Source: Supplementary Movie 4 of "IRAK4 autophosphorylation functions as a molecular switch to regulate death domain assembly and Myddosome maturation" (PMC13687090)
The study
The authors use live TIRF microscopy of mouse EL4 cells to ask how the kinase domains of IRAK proteins affect assembly of the Myddosome, the IL-1 receptor signalling complex built from MyD88 and IRAK proteins through their death domains.

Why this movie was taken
It tests IRAK2 and IRAK3 lacking their kinase domains (Delta Kinase Domain), leaving the death domain. The cells are EL4 triple knockouts (MyD88, IRAK4 and IRAK1 removed; 3xKO) given back MyD88 (not shown), full-length IRAK4-GFP and a truncated IRAK tagged with mScarlet. They are activated on a supported lipid bilayer carrying IL-1β. Top row: truncated IRAK2; bottom row: truncated IRAK3. Columns: IRAK4, then IRAK2 or IRAK3, both in inverted grey (dark is signal), then the merge (IRAK4 green, IRAK2 or IRAK3 magenta, overlap whitish). TIRF shows only the zone next to the bilayer. Frames are 3 s apart; the printed clock runs from 0 to 600 s. The red scale bar's length is not given.

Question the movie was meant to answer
Without their kinase domains, do IRAK2 and IRAK3 appear at IRAK4 puncta or not, and if so when and for how long?

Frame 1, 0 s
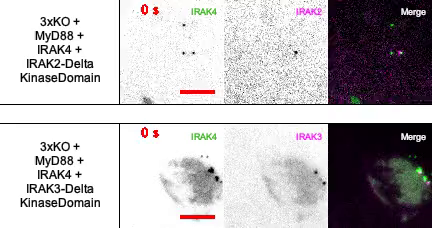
When IL-1β on the bilayer engages its receptor, MyD88 is recruited and oligomerises through its death domain. In the established model, IRAK4 death domains stack onto that MyD88 assembly, and IRAK1 or IRAK2, or the largely inhibitory IRAK3, then joins on top, with the kinase domains projecting outward. These cells keep full-length IRAK4 but carry IRAK2 or IRAK3 cut down to the death domain, so the experiment asks whether that domain alone can bring them into the complex and hold them there.

The IRAK3 cell is already spread on the bilayer. IRAK4 and truncated IRAK3 both fill its footprint diffusely, as an unassembled cytosolic pool would. Along one edge IRAK4 is concentrated in bright clusters, and two IRAK3 puncta lie there, at least one overlapping part of a cluster. Two fainter IRAK4 spots just outside the footprint have no detectable IRAK3.

The IRAK2 cell has barely made contact, showing only a small diffuse IRAK4 patch at the field's edge. Three IRAK4 spots lie apart from it, one carrying IRAK2. With no footprint around them, they may be membrane remnants or background particles rather than new Myddosomes. Because every punctum here predates the recording, none yet reveals recruitment order or lifetime.

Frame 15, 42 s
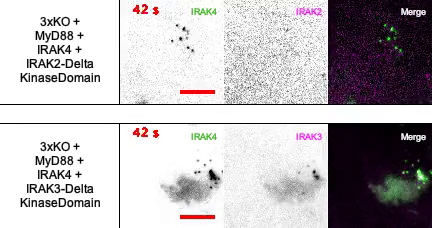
IRAK4 is assembling quickly in both cells, and the truncated IRAKs are not keeping pace. In the IRAK2 row, IRAK4 spots rise from three to about eight within a small area, the first additions appearing within 6 s. Particles or remnants would not multiply like this, so my earlier suggestion is probably wrong: a cell is likely touching down there, its diffuse IRAK4 too dim to show. None of the new spots clearly gains IRAK2. The one IRAK2 spot weakens and is undetectable by 42 s while IRAK4 persists nearby, consistent with dissociation, though bleaching of a few molecules could look the same.

In the IRAK3 cell, the footprint contracts and reshapes while IRAK4 clusters at its edge merge into a larger patch and new puncta appear around it. IRAK3 remains on part of that patch, fluctuating but clear at 42 s, and is faint or absent at most new puncta. Its death domain can therefore associate with IRAK4 assemblies, but only at some of them so far.

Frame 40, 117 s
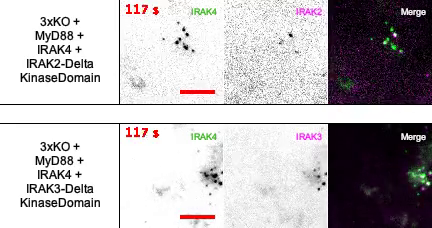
Truncated IRAK2 is settling on some IRAK4 assemblies for tens of seconds, while truncated IRAK3 stays at some of its own. In the IRAK2 row, the IRAK4 puncta persist and several brighten, as expected if more IRAK4 is loading onto MyD88. One punctum whose IRAK4 was there from the start carries IRAK2 from about 45 to 90 s, then largely loses it while IRAK4 stays bright. At another, IRAK4 roughly triples between 45 and 90 s; IRAK2 is faint there from about 63 s and firm from 105 s, becoming the strongest site by 117 s. IRAK4 therefore leads at both. Losing IRAK2 at one punctum while it strengthens at another argues against general bleaching, though a few molecules at one site could bleach. Its death domain probably binds only some sites and can leave them.

In the IRAK3 row, the diffuse footprint moves away from the clusters and almost vanishes by 105 s, while a separate diffuse IRAK4 zone emerges around them. I was therefore probably wrong to assign the clusters to that footprint; they more likely belong to a neighbouring cell now settling. Its dense patch resolves into distinct puncta, and IRAK3 marks several throughout, though not all.

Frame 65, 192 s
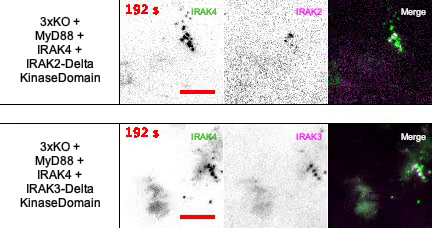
The IRAK4 assemblies in both rows are being gathered together, and the truncated IRAKs hold on to some puncta throughout. IL-1β receptors are mobile on a fluid bilayer, so cortical actin flow is probably sweeping the complexes inward. In the IRAK3 row, the crowded IRAK4 puncta draw into a compact row by about 156 s, and IRAK3 marks most of it through 192 s. Isolated puncta can recruit it too. One that becomes firm around 126 s gains IRAK3 within seconds and carries it until about 168 s, then lacks it through 192 s while its IRAK4 dims and recovers. Packing is therefore not required, and the association looks reversible.

In the IRAK2 row, the IRAK4 puncta also pack closer and some merge. One punctum keeps IRAK2 in every frame from 117 to 192 s, dimmer around 177 s, and two or three others carry weaker signal. The death domain alone can thus sustain association at a site for over a minute, by retention or continual replacement, although most IRAK4 puncta still lack it. A second cell begins to touch down nearby from about 177 s, as a faint diffuse IRAK4 zone without puncta.

The neighbouring IRAK3 cell regains a diffuse footprint without bright puncta, consistent with contact before assembly.

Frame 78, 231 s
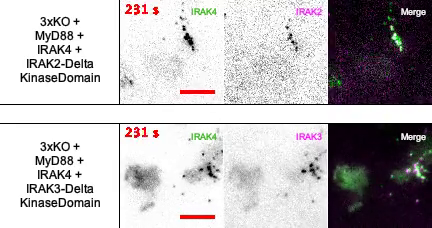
Both truncated IRAKs are occupying more of the existing IRAK4 assemblies, well after IRAK4 itself arrived. In the IRAK2 row, IRAK4 puncta condense into a tight elongated string. IRAK2 marks two to four spots through about 207 s, then spreads to roughly five by 231 s. Sites probably accumulate as the assemblies mature, though merging also packs enough molecules together to rise above noise. New small IRAK4 puncta in the cell at the field's edge have no clear IRAK2, again suggesting that IRAK4 comes first.

In the IRAK3 row, the cell extends a thin contact zone, and IRAK3 remains on the cluster while marking additional puncta around it. The punctum at the extension's tip lacks clear IRAK3. The isolated punctum that had lost IRAK3 shows it again from 198 s and keeps it through 231 s, even as its IRAK4 dims, and a second isolated punctum carries it faintly by 231 s. If this is the same complex, its regain means IRAK3 rebinds, so bleaching alone does not explain the earlier loss. The neighbouring cell re-spreads broadly, still without puncta.

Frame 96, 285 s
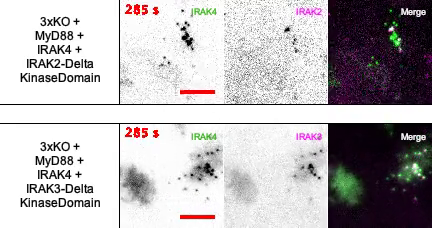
Fresh IRAK4 assemblies are nucleating in both rows without IRAK2 at first, while older IRAK2 sites hold. In the IRAK2 row, the second cell, until now with only diffuse IRAK4, gains one punctum by about 255-261 s and about three by 276-285 s, none with detectable IRAK2. Because these assemblies form during the recording, they support IRAK4 arriving first, with IRAK2 lagging by at least about half a minute, if it comes at all. In the older string, one punctum near the upper end holds strong IRAK2 almost continuously through the interval. Others lie at the lower part, and part of the IRAK4-rich middle thins to bare by 285 s. Occupancy therefore does not simply rise as IRAK4 packs together: some sites hold IRAK2 while others lose it.

In the IRAK3 row, the activated cell widens its contact and gains peripheral IRAK4 puncta. IRAK3 persists on the central cluster and marks some peripheral puncta, so that about half of all puncta carry it at 285 s. The neighbouring cell's lobes join into one footprint, still without puncta.

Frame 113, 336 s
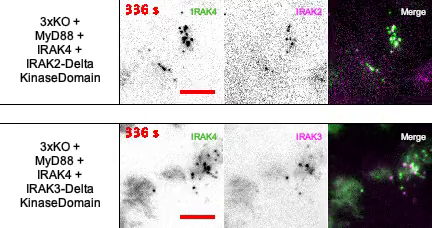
Newly formed IRAK4 assemblies in the second IRAK2 cell are maturing, and one now seems to acquire truncated IRAK2. The puncta that appeared from about 255 s persist, shift and draw into a short line by 336 s, where faint IRAK2 is convincing at one end from about 327 s and at the brightest part at 336 s. This site formed on camera, so it suggests IRAK4 leads IRAK2 by about a minute, although early IRAK2 could sit below noise. In the older string, IRAK2 still marks several sites, and the strong upper one keeps it throughout.

In the IRAK3 row, the activated cell's footprint pulls back by 312 s, leaving outlying IRAK4 puncta. Some carry strong IRAK3 from about 303 s, so retention does not require the dense cluster. At 336 s two IRAK3 spots lie beside rather than squarely on bright IRAK4, perhaps because they move between exposures, or because IRAK4 is low there. A diffuse lobe also reaches the bilayer between the cells. The neighbouring cell, long without puncta, gains its first IRAK4 punctum at its edge by 324 s, and faint IRAK3 is detectable there from about 333 s.

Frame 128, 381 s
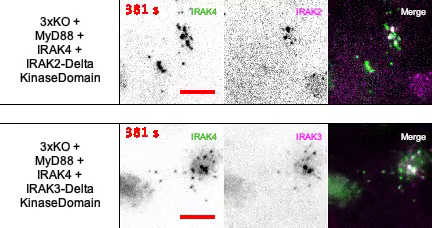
Truncated IRAK2 proves reversible at a young assembly, even as IRAK4 there keeps growing. In the second IRAK2 cell, the puncta that formed on camera brighten and merge into a compact patch by 381 s, but the faint IRAK2 is lost by about 354 s and does not clearly return. It was a visit of roughly half a minute. In the older string, by contrast, IRAK2 stays on about three to five sites throughout, apart from one dim frame at 360 s, and the upper puncta are strongest at 381 s. The older sites thus hold IRAK2, by retention or by replacement, where the younger ones do not.

In the IRAK3 row, the lobe between the cells joins the activated cell by 342 s, then withdraws by about 360 s, leaving IRAK4 puncta behind; one retains faint IRAK3. These complexes are probably still held by ligand-bound receptors, perhaps through fine membrane strands. IRAK3 stays strong on the central cluster. The neighbouring cell's few puncta likewise outlast its retreating edge: one carries intermittent IRAK3 from about 354 to 378 s, while another close by almost never does.

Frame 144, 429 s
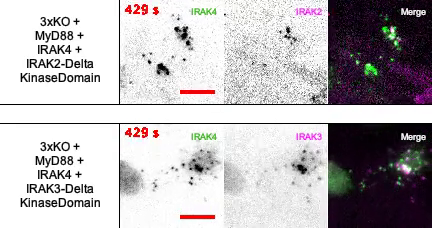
Truncated IRAK3 comes and goes at puncta beside the neighbouring cell, while truncated IRAK2 begins to return, faintly, to the younger assembly. In the IRAK3 row, the neighbouring cell rounds into a smooth footprint. One small IRAK4 punctum beside it shows IRAK3 from about 399 s through 429 s, after a spell without it, although I cannot trace single puncta throughout. The activated cell's central cluster keeps strong IRAK3. Around it, some puncta are IRAK3-rich with little IRAK4 and others the reverse, so the two proteins do not load in a fixed ratio.

In the IRAK2 row, the younger assembly keeps enlarging by gathering IRAK4 puncta, and from about 396 s weak IRAK2, only just above noise, recurs at its edge. In the older string, IRAK2 falls to about two or three sites near 405 s, then marks about six by 429 s. Three of its sites keep IRAK2 through this change, so the rise is mostly new occupancy on top of a lasting core of sites. A separate cell shows diffuse IRAK2 with no detectable IRAK4, so it probably expresses little IRAK4.

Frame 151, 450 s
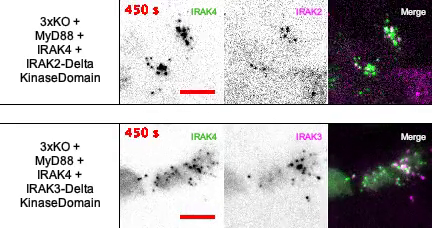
Truncated IRAK2 is now clearly reaching the younger assembly. From 435 s, IRAK2 is detectable in the main patch in every frame, usually as one or two weak, shifting spots, and from 438 s one small flanking IRAK4 punctum holds it steadily. Most of the IRAK4-rich core stays bare, again arguing that IRAK4 amount alone does not set IRAK2 binding. This comes about three minutes after IRAK4 first assembled there, though the flanking punctum may be younger. New IRAK4 puncta below the patch from about 444 s lack clear IRAK2, while the older string keeps several IRAK2 sites.

In the IRAK3 row, a diffuse lobe returns between the cells from about 438 s and fills by 450 s, probably as the membrane resettles over the outlying complexes. Several IRAK4 puncta there gain IRAK3 just as this begins, from about 435 s, and by 450 s most carry some, though few strongly. IRAK3 persists on the central cluster. It also strengthens from 444 s on one of two IRAK4 puncta beside the neighbouring cell, while a bright outlying IRAK3 spot has little IRAK4.

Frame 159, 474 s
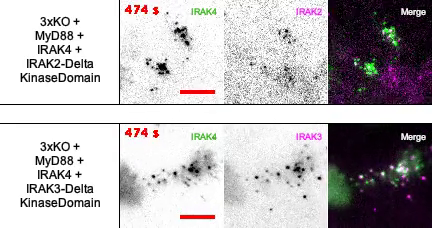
Truncated IRAK3 is becoming prominent on IRAK4 assemblies between the two IRAK3 cells, and it stays there as the membrane lifts away. The gain that began as the lobe formed continues, with IRAK3 on these puncta nearly doubling from 450 to 474 s. By then, with the diffuse lobe almost gone, a line of IRAK4 puncta remains, about four with strong IRAK3. Lower background helps reveal them, but much of the gain comes while the lobe is still attached, so delayed recruitment is likely, perhaps aided by puncta merging. Others still lack IRAK3. In the central cluster, the dominant IRAK3 spot resolves into several smaller ones, so it was probably several complexes packed together.

Truncated IRAK2 continues to build at the younger assembly. The main patch shows it in every frame, somewhat brighter from about 462 s, and the flanking punctum keeps its signal through 474 s. The older string dims slightly by 471-474 s but still carries about five sites. The IRAK2-rich cell spreads its diffuse signal toward the younger assembly, still without clear IRAK4; any spots there cannot be taken as Myddosomes.

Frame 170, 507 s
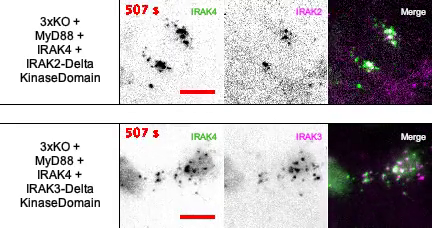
Truncated IRAK2 is now firmly established in the IRAK4-rich core of the younger assembly. A distinct spot is strong there by 477 s and persists through 507 s, while the core's total IRAK2 more than doubles. The diffuse signal of the IRAK2-rich cell weakens and pulls back after 480 s, so overlap with that cell does not explain it. This comes about three and a half minutes after IRAK4 first assembled there, so the death domain binds the core well but late, and at few sites. The flanking punctum meanwhile loses its IRAK2 by about 489 s and keeps its IRAK4, so occupancy is being lost at one site while it grows at another. The older string still carries about four IRAK2 sites, and a newer IRAK4 punctum below the patch brightens without clear IRAK2.

Truncated IRAK3 fluctuates between its two cells. The strongest punctum at 474 s dims, and the overall signal falls by roughly 40% by 507 s with a partial recovery near 500 s, while IRAK4 persists and groups into small clusters. Some dissociation is likely, though bleaching could contribute. In the activated cell, the footprint broadens again and IRAK3 remains on many puncta, now more dispersed.

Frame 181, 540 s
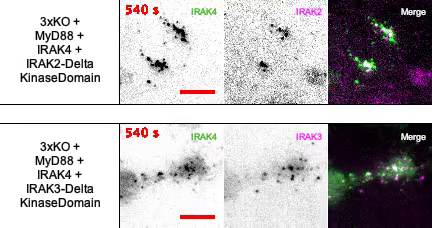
Truncated IRAK2 is holding on in the IRAK4-rich core of the younger assembly rather than just visiting. It is present in every frame from 507 to 540 s with no lasting decline, at one to three spots. With strong signal since 477 s, the core has carried IRAK2 for more than a minute, by retention or by repeated exchange at a few sites, since one molecule need not stay that long. The older string lengthens and keeps about three to six IRAK2 sites, while the small IRAK4 punctum below the younger patch still lacks lasting IRAK2. The IRAK2-rich cell settles again as a diffuse patch without IRAK4 assemblies.

In the IRAK3 row, the activated cell's puncta become more dispersed within its footprint, and IRAK3 stays strongest at the central cluster. Between the cells, IRAK4 puncta now form a line as diffuse membrane contact returns around them; only one has clear IRAK3. Two outlying IRAK3 spots have little IRAK4, so IRAK3 spots alone cannot be counted as Myddosomes.

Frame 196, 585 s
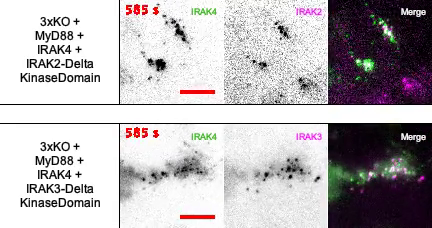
Truncated IRAK3 is strengthening on the IRAK4 assemblies between the two cells, where it had dimmed without disappearing. As diffuse contact rounds up there by about 555 s, IRAK4 puncta gather around it, one with strong IRAK3 and the rest with little. IRAK3 appears more widely from about 564 s and marks most of the puncta by 576-585 s, while the contact narrows and then joins the neighbouring cell's spreading footprint. Bleaching cannot explain a rise, so IRAK3 probably binds anew, although regrouping of puncta could add to it. The activated cell's central cluster keeps IRAK3 on several puncta.

In the IRAK2 row, the younger assembly compacts into a denser IRAK4 core that keeps its IRAK2 in every frame through 585 s. A flanking punctum gains a second site, intermittent from about 552 s and as bright as the core's spot by 585 s. The denser core brings no matching rise in IRAK2. The older string now carries about five IRAK2 sites. The IRAK2-rich cell concentrates its signal into brighter spots from 576 s without detectable IRAK4, so those are not evidence of Myddosomes.

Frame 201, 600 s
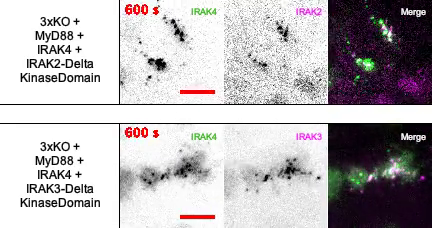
Truncated IRAK3 is staying on selected IRAK4 assemblies while neighbouring ones go without it, even under the same patch of membrane. Between the two IRAK3 cells, diffuse contact swells again into a rounded lobe by 597-600 s, revealing a group of IRAK4 puncta with little IRAK3. The assembly between that lobe and the activated cell keeps strong IRAK3 throughout, as does the central cluster, so local membrane contact does not explain which complexes carry it.

In the IRAK2 row, the older string still has several IRAK2 sites. The younger core keeps a clear IRAK2 spot to 600 s, with total signal somewhat below its earlier level, and the flanking punctum keeps its own. The IRAK2-rich cell's brighter spots blur back into a diffuse patch, so they were not lasting assemblies.

Overall, both death domains can reach IRAK4 puncta without their kinase domains, usually after IRAK4 and only at some sites, and at some of those they stay for minutes. IRAK3 marks a larger share of puncta here, although expression and detection may differ between the cells.

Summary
IL-1β on the bilayer engages its receptor, and MyD88 (not imaged here) is known to oligomerise and recruit IRAK4, with other IRAKs joining through their death domains. IRAK4 assembled first and kept accumulating. In the IRAK2 row, its puncta multiplied by 42 s and condensed into a string by 231 s. A second cell nucleated puncta from about 255 s, which merged into a compact patch by 381 s. Truncated IRAK2 left some early puncta within a minute but held others for minutes, and the older string carried several sites at once for most of the movie. At the younger assembly it visited at about 327-351 s, returned from about 396-435 s, was strong in the core by 477 s and was still there at 600 s.

Truncated IRAK3 was already on IRAK4 clusters at 0 s and remained on the activated cell's central cluster to 600 s. Between the cells it rose from about 435 s, dimmed around 507 s and strengthened again from about 564 s. Many IRAK4 puncta had neither partner detectable.

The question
Yes, both proteins appear at IRAK4 puncta without their kinase domains, but only at some. At a given moment about 40% of clear IRAK4 puncta coincide with IRAK2 and 70% with IRAK3, against roughly 10-25% by chance. Sensitivity differs between the rows, so the two shares are not a ranking. IRAK4 usually led. In the younger assembly, IRAK2 first came about a minute after IRAK4 and lasting core signal about three minutes after. IRAK3 followed within seconds at one isolated punctum (126-129 s) and roughly ten seconds at the neighbouring cell's edge (324-333 s), though its first clusters predate recording. In EL4 cells, full-length IRAK1 follows MyD88 by about 41 s on average and IRAK4 by about 14 s (PMC8105725). IRAK2 occupancy lasted from tens of seconds to nearly five minutes at the longest-held sites, and IRAK3 stayed at one cluster for ten minutes. Merging and replacement mean these are lifetimes of sites, not of molecules. Without full-length IRAK2 and IRAK3 alongside, the movie cannot show what kinase-domain loss changes.

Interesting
First, IRAK4 amount predicts partner occupancy only weakly. Brighter IRAK4 puncta carry IRAK2 more often, yet the IRAK4-rich young patch was almost free of it at 360-381 s and filled only later, at a few sites. Maturation or a limited number of sites could explain this, and IRAK4 display saturation hides part of the range. I am fairly confident of the mismatch, less of its cause. Measuring copy number per punctum over time, across a range of IRAK2 expression, would separate these.

Second, IRAK3 can leave and return. One isolated punctum carried it at 129-168 s, lacked it at 174-195 s and had it again from 198 s, suggesting dissociation and rebinding. My confidence is moderate, because IRAK4 there also dipped and the complex may have been replaced. FRAP and single-molecule dwell times on tracked puncta would test it.

Third, IRAK4 puncta stayed on the bilayer where the diffuse footprint withdrew, notably around 360 and 474 s. Receptor-ligand bonds may hold them in membrane strands or shed fragments. The persistence is clear, the explanation a guess. A membrane dye with labelled IL-1β would show whether membrane remains, and actin inhibition whether contraction drives the withdrawal.

